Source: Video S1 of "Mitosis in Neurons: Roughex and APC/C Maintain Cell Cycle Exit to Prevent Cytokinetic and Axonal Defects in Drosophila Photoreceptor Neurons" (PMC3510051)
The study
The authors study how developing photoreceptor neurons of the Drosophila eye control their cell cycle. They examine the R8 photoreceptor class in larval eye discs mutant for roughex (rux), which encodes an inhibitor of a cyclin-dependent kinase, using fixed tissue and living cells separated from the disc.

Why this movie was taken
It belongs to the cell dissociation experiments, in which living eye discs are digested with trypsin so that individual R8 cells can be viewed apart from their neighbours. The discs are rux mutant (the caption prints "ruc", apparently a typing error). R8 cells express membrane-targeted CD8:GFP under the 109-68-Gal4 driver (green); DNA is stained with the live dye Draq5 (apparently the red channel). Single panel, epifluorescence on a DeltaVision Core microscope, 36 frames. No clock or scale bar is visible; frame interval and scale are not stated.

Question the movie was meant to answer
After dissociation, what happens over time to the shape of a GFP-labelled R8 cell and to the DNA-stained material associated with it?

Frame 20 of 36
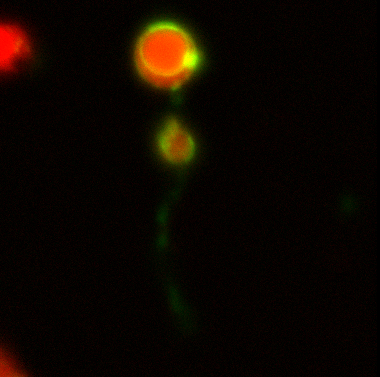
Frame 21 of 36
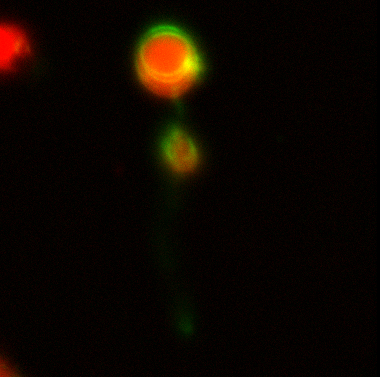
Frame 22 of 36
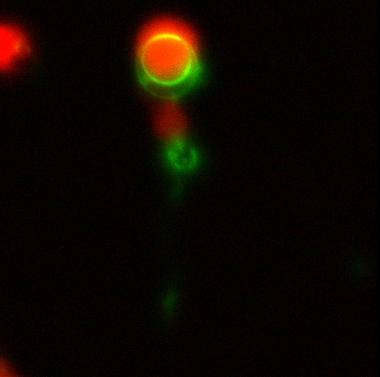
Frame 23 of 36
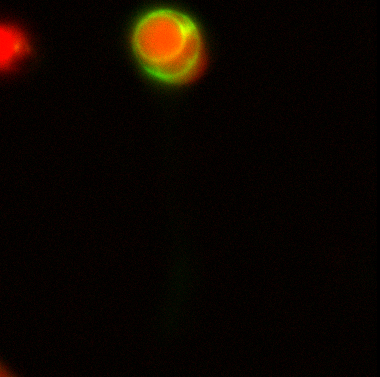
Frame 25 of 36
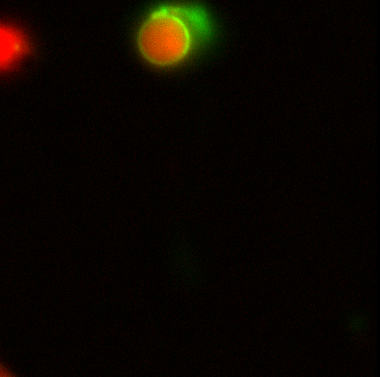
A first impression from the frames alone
Smaller R8 body abruptly joins the larger one after long, nearly constant separation. Frames: the two bodies keep a clear gap through frame 21. In frame 22 the Draq5-stained body lies inside the gap, beside a CD8:GFP ring that was recorded at a different position. By frame 23 the gap and the separate body are gone, and a partly GFP-ringed lobe sits beside the larger nucleus. Established: neurites and incomplete division bridges can hold tension and retract when adhesion is lost; rux loss allows inappropriate cell-cycle entry. Inference: a swollen or nucleus-bearing part of one R8 was drawn back into its soma along a thin neck. This is what one would expect if a second nucleus had been lodged in the axon without cytokinesis. Mitosis and cytoplasmic continuity are not shown.

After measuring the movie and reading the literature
Swelling on axon snaps back into its neuron
In one detached fly eye neuron, a DNA-stained swelling on the axon, probably a second nucleus left by a failed division, is suddenly drawn back to the cell body, as the paper's own caption for this movie describes.

Limits first. This is 1 event in 1 cell in the only movie. Whether the small body is a whole nucleus, whether cytoplasm is shared, and what force moved it cannot be tested here: that needs a lamin or histone marker, photobleaching and z-stacks. One test came out against the simplest form of the idea. In unsaturated frames the small body carries only about a quarter of the large body's DNA dye, although equal sister nuclei should stain alike. Unequal dye entry could explain this (inference), and the paper's own rounded binucleate cell shows unequal nuclei (Fig 3I).

The observation itself holds. Two GFP-outlined, dye-stained bodies lie in line with an axon. Their separation falls from 101 to about 84 px, stays at 83-86 until frame 19, and reaches 91-92 in frames 20-22 as both are displaced downward; a neighbouring cell stays still. Frame 22 looks odd because the colours appear to have been taken in turn, green then red (inference). Within it the small body moved about 35 px toward the large one, which also jumped up. Frame 23 shows one double-ringed object with a lobe. The red body is not GFP leaking into the red channel. A narrow neck lies in the gap in 6 of 6 frames from 16 to 21, well above controls, but it is weak in frame 22.

The best explanation, at about 80%, is the first reader's: an axonal part of one R8 neuron, probably bearing its second nucleus, was drawn back to the cell body. A tethered second cell and a swelling without a full nucleus remain possible.

The aftermath is less clear. Whole-cell red falls from 698k to 333k over frames 23-26 while the neighbour hardly changes, and the lobe fades by frame 25. However, the small body was already dimming from frame 17, before closure, so leakage, focus change or lysis cannot be separated. The large body's inner ring stays a distinct circle. The clip shows compartments joining; it does not show nuclei fusing.

As a finding this is already reported. Video S1 is titled "Collapse and lysis of binucleated R8 after dissociation", and its caption says separated nuclei tend to collapse into one round binucleate cell, as evidence of shared cytoplasm. Figure 3F-I gives controls and stills; Figures 4-6, S1 and S2 add no dissociation data. The nearest other papers opened, PMC13743039 and PMC6418114, concern bridged or multinucleate neurons without this movement in the passages read. What remains is a description of abruptness in one cell without a time scale.

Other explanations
1) Small body only moved above or below the large one, separation kept (about 5%). For: single plane, falling small-body signal in frames 17-22, lobe gone from focus by frame 25. Against: seen 20 px closer within frame 22 while the large body also jumps; sharp GFP lobe in frames 23-24. Test needed: z-stack, not available.
2) Two separate cells tethered by membrane (about 8%). For: own GFP outline for each, unequal dye (about 4:1). Against: coupled motion, neck, axon continuing in line, and no wild-type dissociated R8 reported with two nuclei. Test needed: photobleaching, not available.
3) Axonal swelling or fragment with dye but no full nucleus (about 6%). For: dye fills the whole profile and is only about a quarter of the soma's. Against: discrete axonal nuclei in rux (Fig 3G) and none in wild type (Fig 3F); Fig 3I also shows two unequally bright nuclei in one cell. Test needed: lamin or histone marker, not available.
4) Splice or stage drift (under 1%): neighbour shift 0.1 px or less.
Separate issue: fusion of the two nuclei is not shown. The large body's inner ring stays a distinct circle (fitted radius 23.5 px at frame 22, 24 at 24, 20 at 26) and the lobe fades.

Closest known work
PMC3510051 (source, opened in passages): nearest; same movie, same event, same explanation. Left over: only measurements of one event, and that nuclear fusion is not visible in this clip.
PMC13743039 (opened, passages): C. elegans lem-3 neurons joined to sister cells by stable bridges, with cytoplasm shown to mix; same idea of two nuclei in one neuronal syncytium; differs in that the bridges are stable, and no collapse was described in the passages read.
PMC6418114 (opened, passages): mammalian neurons forced into M-phase; 8 anaphase/cytokinesis failures and 4 completed divisions; multinucleated neurons; no axonal nucleus or recoil in the passages read.
PMC9856751 (abstract only): mechanical tearing of Drosophila dendrites; concerns tension, not nuclei.

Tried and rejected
Stage drift; GFP-to-red crosstalk; spliced frames (frame differences change smoothly); simple bleaching as cause of the red loss in frames 23-26 (neighbour 251k to 242k). Withdrawn from my first draft: that dye loss begins at joining; the small body was already dimming from frame 17. Withdrawn: the first neck measure, which included the small body's nub; replaced by a ridge test with flank controls. No conclusion: axon shortening as driver (far strand blurred and near background); nuclear fusion by dye conservation (large body saturated, frames 3-26).

